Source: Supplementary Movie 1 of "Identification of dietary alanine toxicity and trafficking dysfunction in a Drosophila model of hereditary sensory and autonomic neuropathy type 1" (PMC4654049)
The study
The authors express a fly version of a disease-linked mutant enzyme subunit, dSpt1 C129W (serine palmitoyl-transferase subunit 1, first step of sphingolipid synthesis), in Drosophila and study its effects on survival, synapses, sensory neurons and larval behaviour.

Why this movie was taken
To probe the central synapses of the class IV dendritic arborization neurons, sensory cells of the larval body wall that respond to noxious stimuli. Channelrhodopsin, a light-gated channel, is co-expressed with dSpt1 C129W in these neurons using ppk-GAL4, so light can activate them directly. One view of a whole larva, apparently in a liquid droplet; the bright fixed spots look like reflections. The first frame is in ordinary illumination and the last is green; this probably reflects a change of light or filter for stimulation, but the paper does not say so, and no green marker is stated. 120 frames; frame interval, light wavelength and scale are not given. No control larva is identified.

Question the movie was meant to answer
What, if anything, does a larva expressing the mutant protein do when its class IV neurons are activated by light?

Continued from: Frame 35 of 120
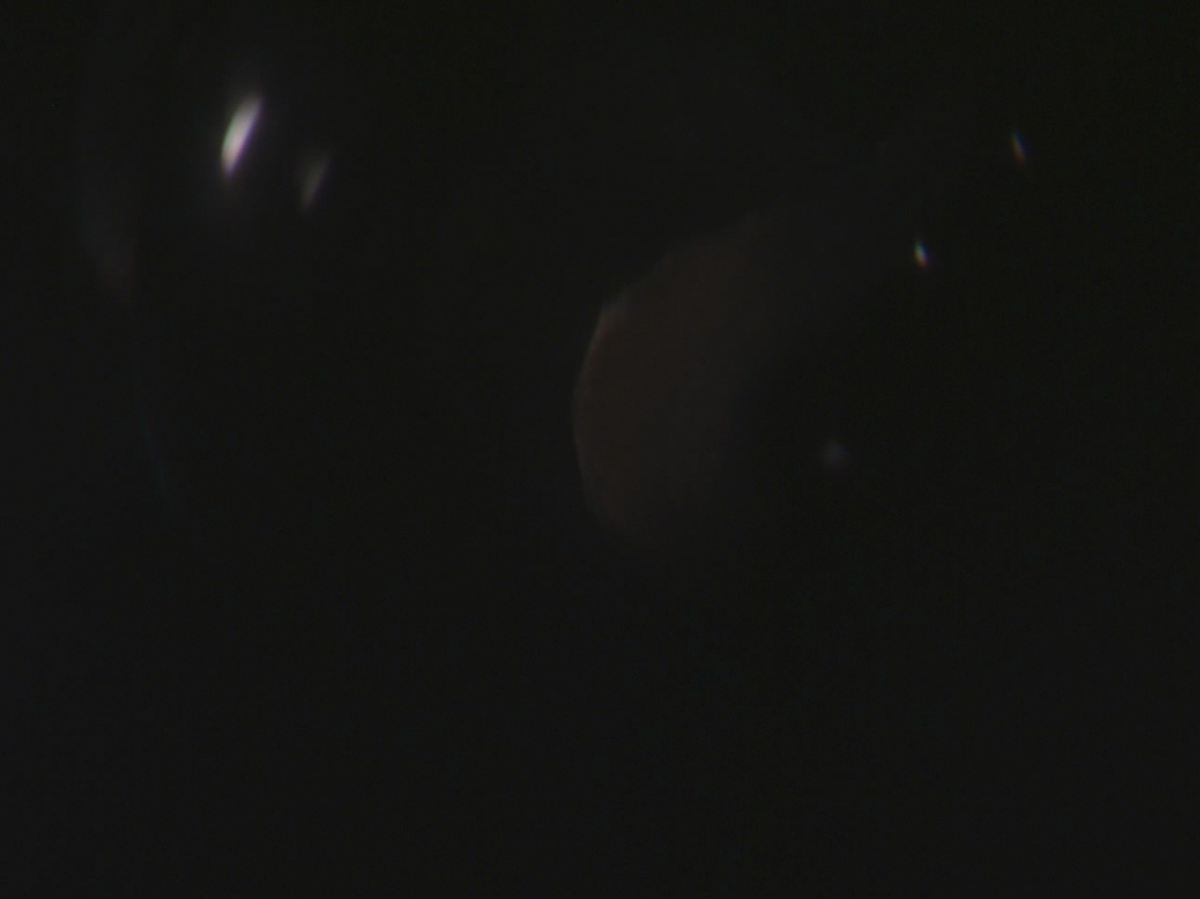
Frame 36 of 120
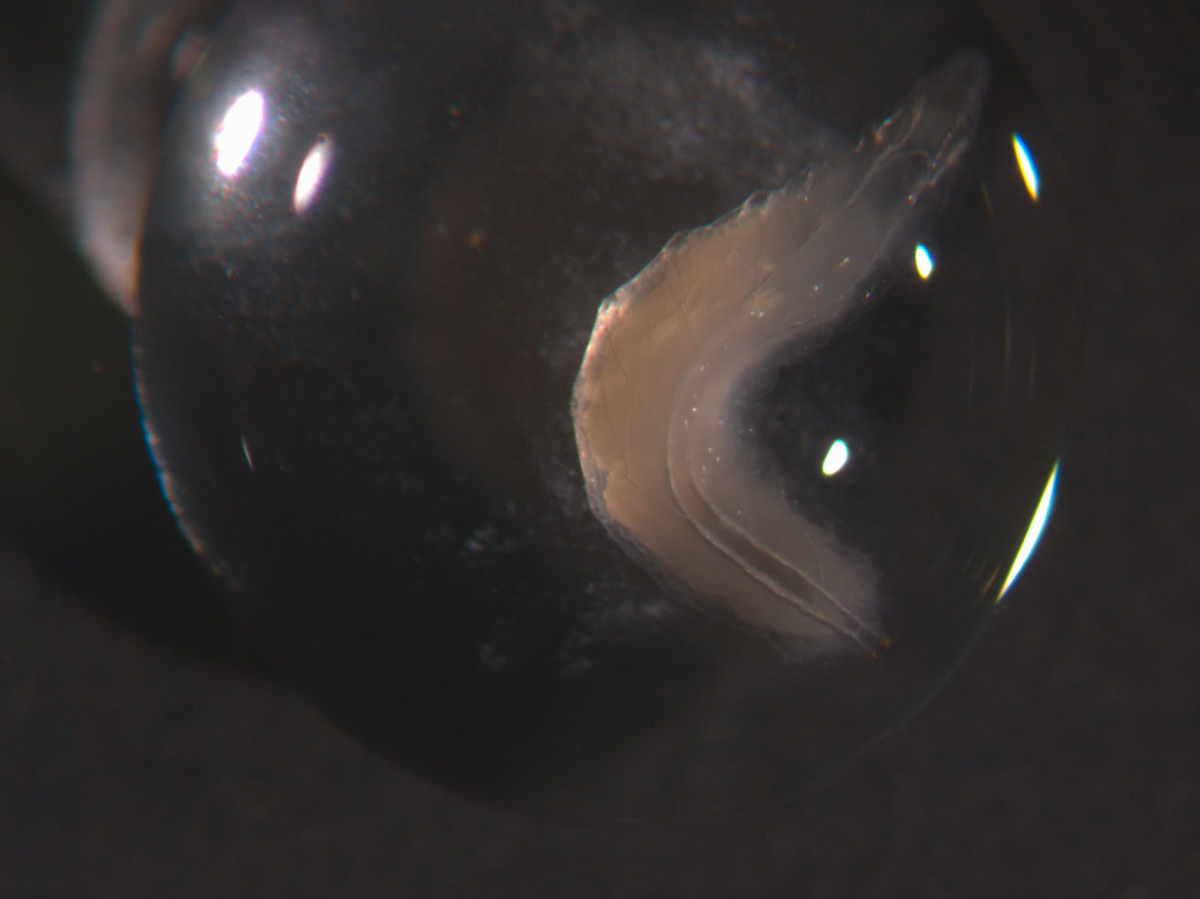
The larva shows no detectable motor response as ordinary-looking light returns. The outer flank and the inner side of the bend stay where they were, so the body-wall muscles have neither tightened nor released the turn, at least across this one step.

The parts lost in the dark can now be read: the head is stretched out and narrow rather than withdrawn, the spiracles lie at the end of the opposite limb, and the overall bend is still near a right angle. Both tracheal trunks run between the flanks, nearer the inner one, leaving the dorsal surface in view with no sign of a completed roll.

The dark interval was thus brief, perhaps a filter in transit or the camera adjusting its exposure. White light may contain enough blue to open channelrhodopsin, but one step cannot separate failed transmission from weak stimulation or a response still to come.

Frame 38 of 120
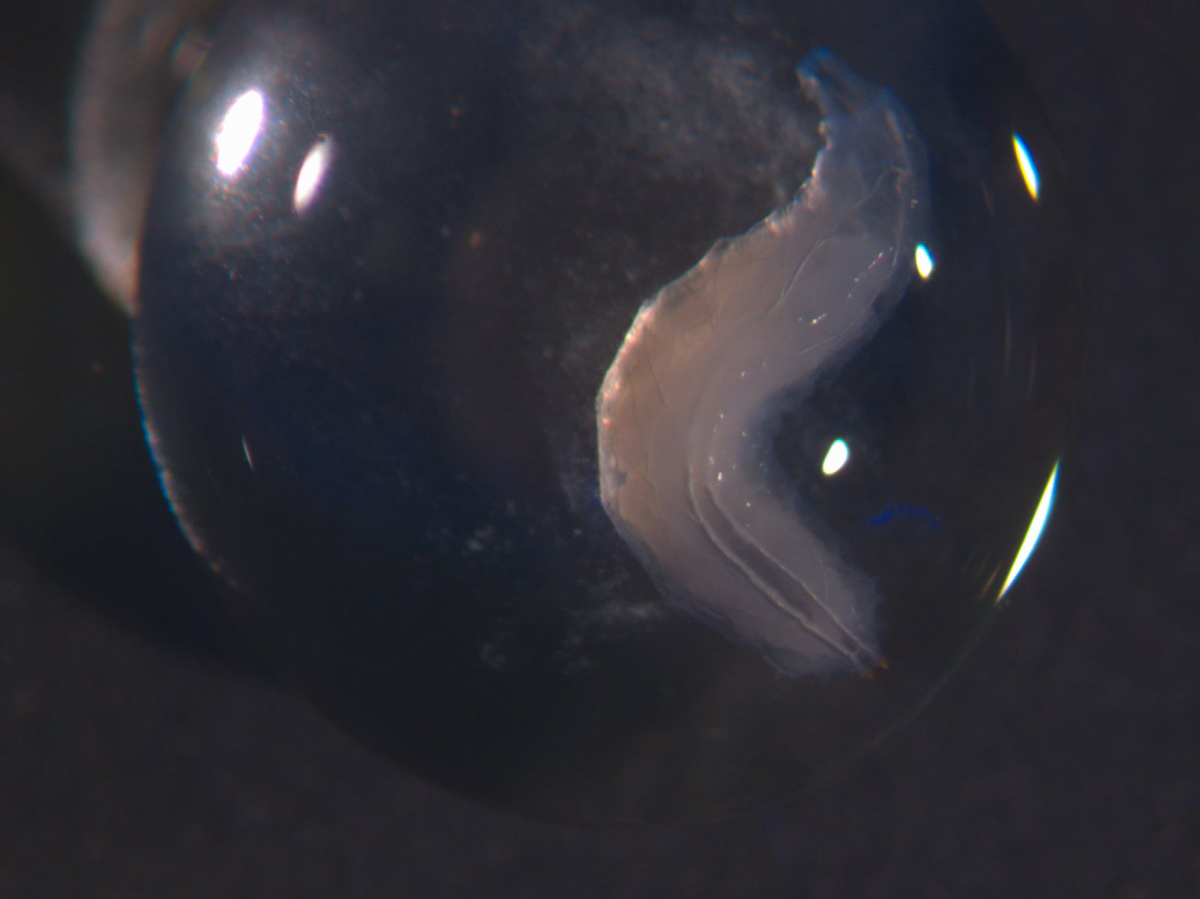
The larva is swinging its head and front segments to the opposite side just as short-wavelength light appears to be added, a plausible stimulus for opening channelrhodopsin in the class IV neurons. A blue-light cast and a new reflection on the droplet appear first, while the head draws in slightly; in the next step the front folds sharply toward the former outer flank. Muscles on that flank are probably shortening, since its cuticle crumples there. The rear keeps most of its old curve, so the body becomes an S.

This timing fits a light-evoked response, but the S opens the posture instead of closing it into a C, and the tracheal trunks keep their place between the flanks, so there is no roll yet. The larva made a similar reversal earlier without this light. From other work, larvae also turn from blue light through their own photoreceptors, including light-sensitive class IV neurons, so this swing alone does not show that channelrhodopsin-driven transmission is intact.

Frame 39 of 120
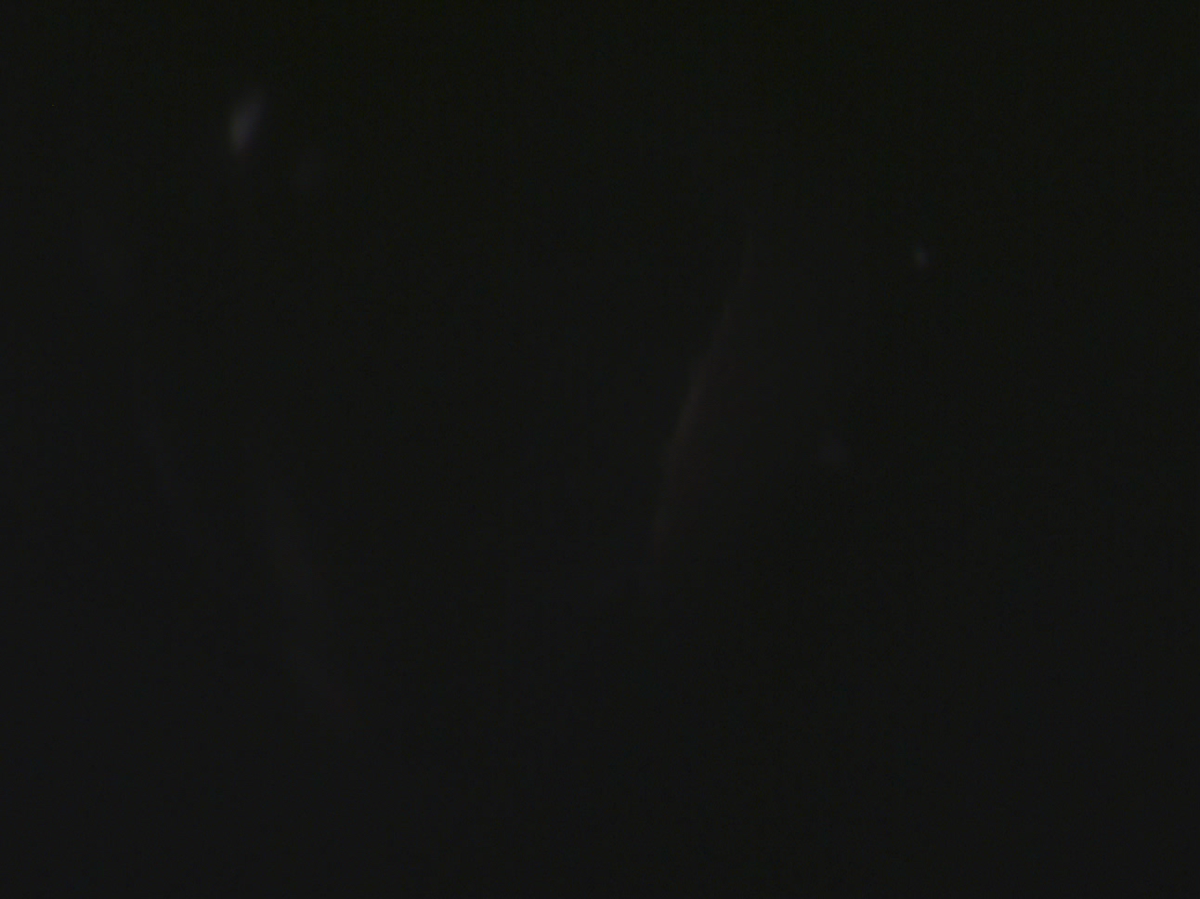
The larva keeps moving as the light falls to near-darkness, unlike in the earlier dark interval, when it held still. The only well-lit strip of body wall, the outer flank of the former mid-body bend, has gone from rounded to nearly straight and shifted inward, while the fixed reflections stay put. The simplest explanation is that the muscles opposite this flank are relaxing or those beneath it are contracting, partly opening the bend. Passive swinging in the liquid or a turn about the long axis could also move this edge.

Neither end nor the tracheal trunks can be read, so a roll or a C-bend is neither shown nor excluded.

The short-wavelength cast has also gone, so that light may have been only a brief exposure during another filter change. This weakens my last note's case for a sustained stimulus. Channelrhodopsin may have opened briefly, but the movement could equally continue the swing already under way, so it does not yet show transmission from the mutant-expressing neurons.

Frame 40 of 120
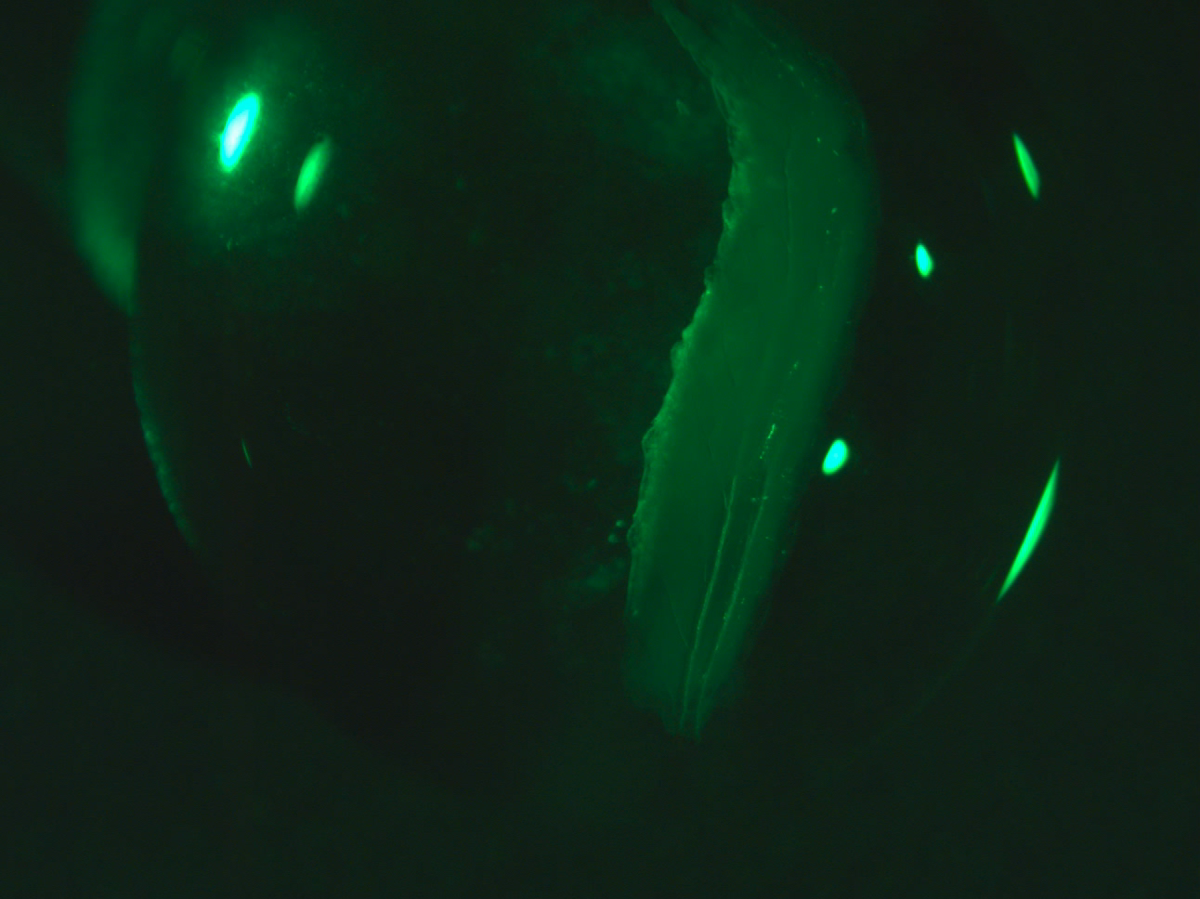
The larva has reversed its bend: the flank that was on the outside is now the inner, shortened side. Its cuticle is crumpled along much of the visible body while the opposite flank is smooth, which supports muscle contraction beneath it over purely passive swinging as the cause of the edge movement in the dark. That edge shifts only slightly in this step, so most of the reversal came earlier.

Both tracheal trunks are readable again in one limb, still between the flanks and toward the same side as before, so no completed roll is evident. The curve is open rather than a tight C, although the body's ends are not fully visible.

The new view looks like a fluorescence filter set, probably with blue excitation that could open channelrhodopsin and fire the class IV neurons. The diffuse glow is perhaps cuticle autofluorescence and shows no neuron-shaped pattern. Because the reversal began before this view appeared, it cannot be credited to this light; new tightening or rolling from here would be more informative.

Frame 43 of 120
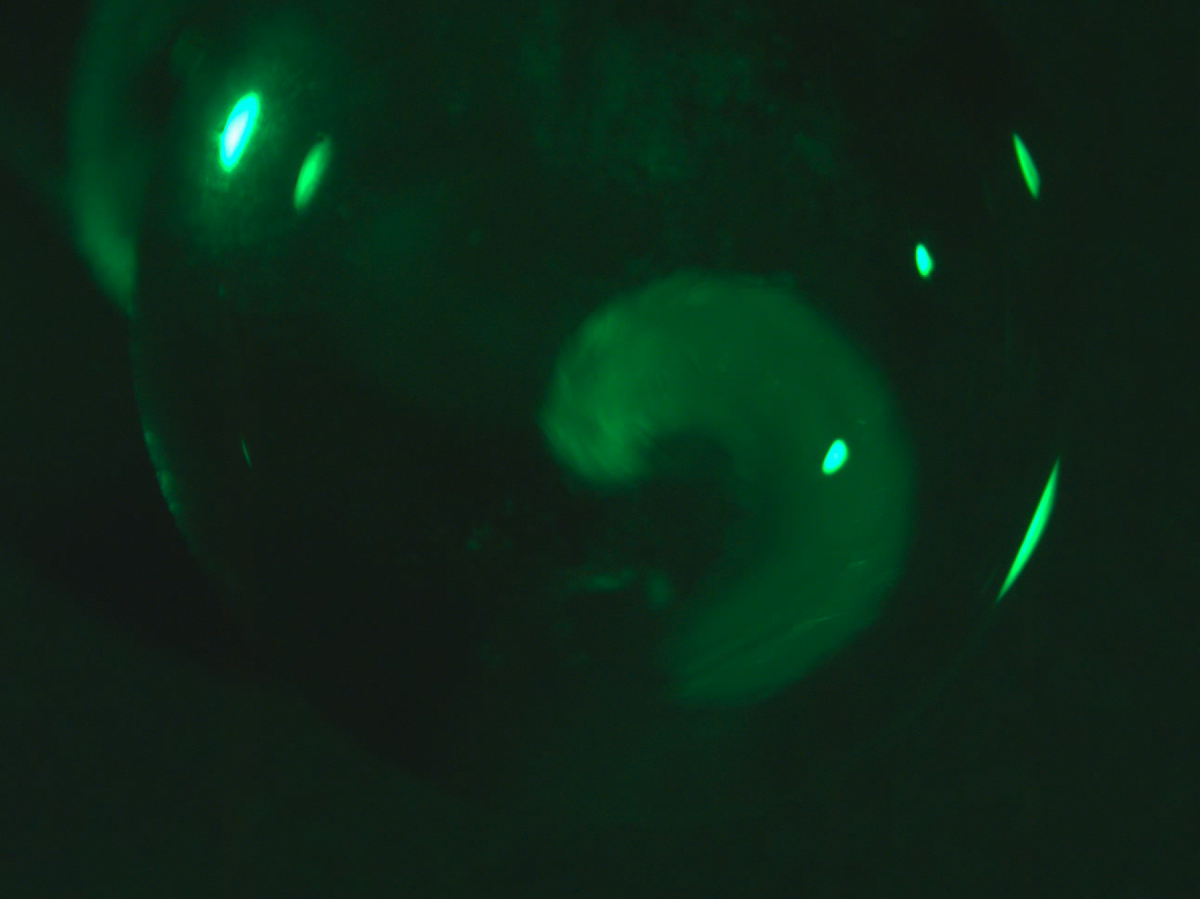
The larva abruptly closes its open bend into a tight C, the first posture here that resembles the one preceding nociceptive rolling. For one step under the probable excitation light it is nearly still. Then the front half blurs into a broader curve, and one step later it curls back toward the rear along the already shortened flank. Muscles on that flank are probably contracting together across many segments, more extensively than in the earlier stepwise turns.

The body turns about its long axis as it curls. When the bend begins to deepen, the posterior tracheal trunks lie close to the outer flank, so the belly faces the inside of the curve; in the tight C they are faint but readable near the tail, closer to the middle. From other work, nociceptor-evoked C-bends usually begin with flexion on the ventral side (PMC13615696), although this larva also bent that way under ordinary light. The partial turn could be the start of a roll, but no completed roll is seen.

The timing fits channelrhodopsin firing the class IV neurons, with their mutant-expressing output synapses still able to recruit the escape circuit. Larval photoreceptors, the cells' native light sensitivity, or a continuation of the earlier reversal remain alternatives, and there is no control.

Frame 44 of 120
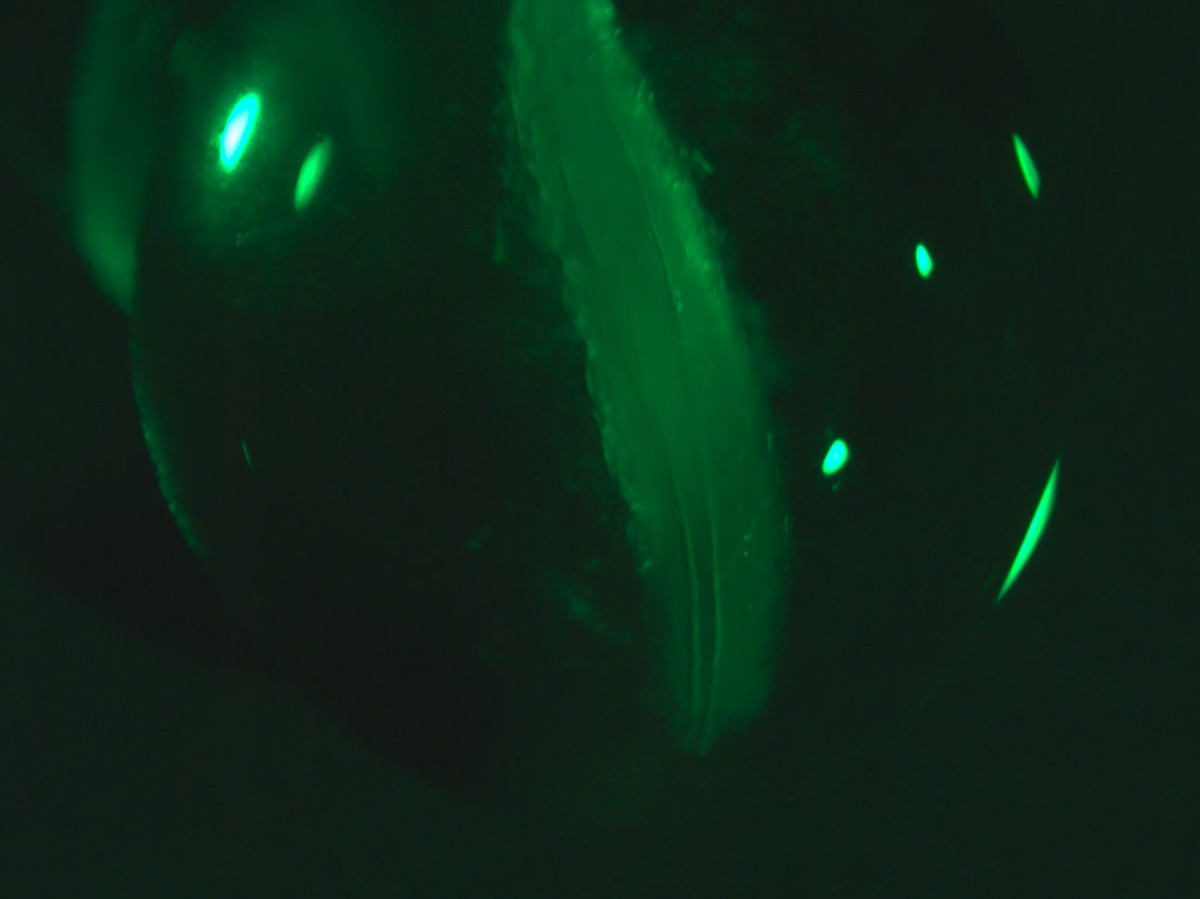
The larva springs out of the tight C within one frame step and now lies nearly straight, so the strong contraction along the inner flank has been released, probably with help from the opposite muscles and the pressurized body cavity. The tail stays close to where the rear limb of the C ended, while the front half swings out and beyond view. Small cuticle folds roughen both flanks, which suggests some bilateral longitudinal shortening, or folds left over from the bend.

The tracheal trunks are sharp again near the tail and now run close to the midline, a little beyond where they lay in the C. The dorsal side has thus swung from near the outer flank to facing us over the curl and its release, a partial turn about the long axis. The trunks can be followed near the tail in each of these frames, so a full roll would have to fit between two of them; a partial twist is the simpler reading.

From other work, escape rolling keeps the C while the body rotates, about 1.6 seconds per turn (PMC13615696). So brief a curl fits vigorous thrashing or an interrupted escape better than sustained rolling. Light-evoked output from the mutant-expressing neurons remains possible but unproven.

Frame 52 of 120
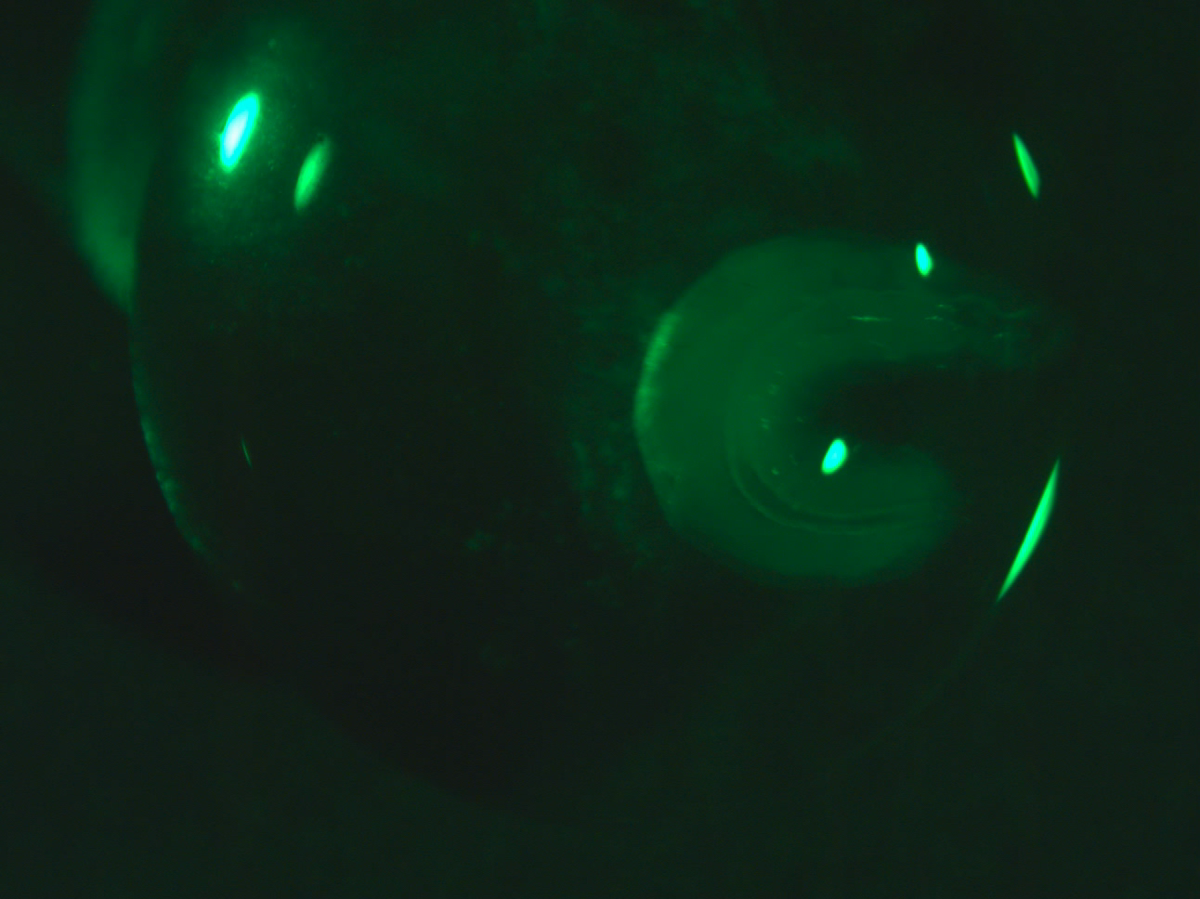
The larva is thrashing from side to side and then holding a second tight C, so its motor circuits can drive strong contraction along either flank in quick alternation. It first lies almost straight, pivoting slowly with folds along both flanks. It then curls broadly one way with the head in view, and straightens as the tail swings across. Finally it bends hard the other way. This C lasts three frames and closes after the first, bringing the two ends nearer each other while the head, at first drawn in, stretches out again.

The body rocks about its long axis with these bends. In the first curl the tracheal trunks swing close to the outer flank, so the belly faces the inside, as when the earlier C began; one step later they return toward the middle. In the second C they lie near the middle of the rear limb and toward the inner side at mid-body. The dorsal side stays in view throughout, so this is back-and-forth twisting and not a completed roll.

Repeated large bends under the probable excitation light make channelrhodopsin-evoked output through the mutant-expressing neurons more plausible. Yet alternation without rolling also fits struggling in liquid or native light avoidance.

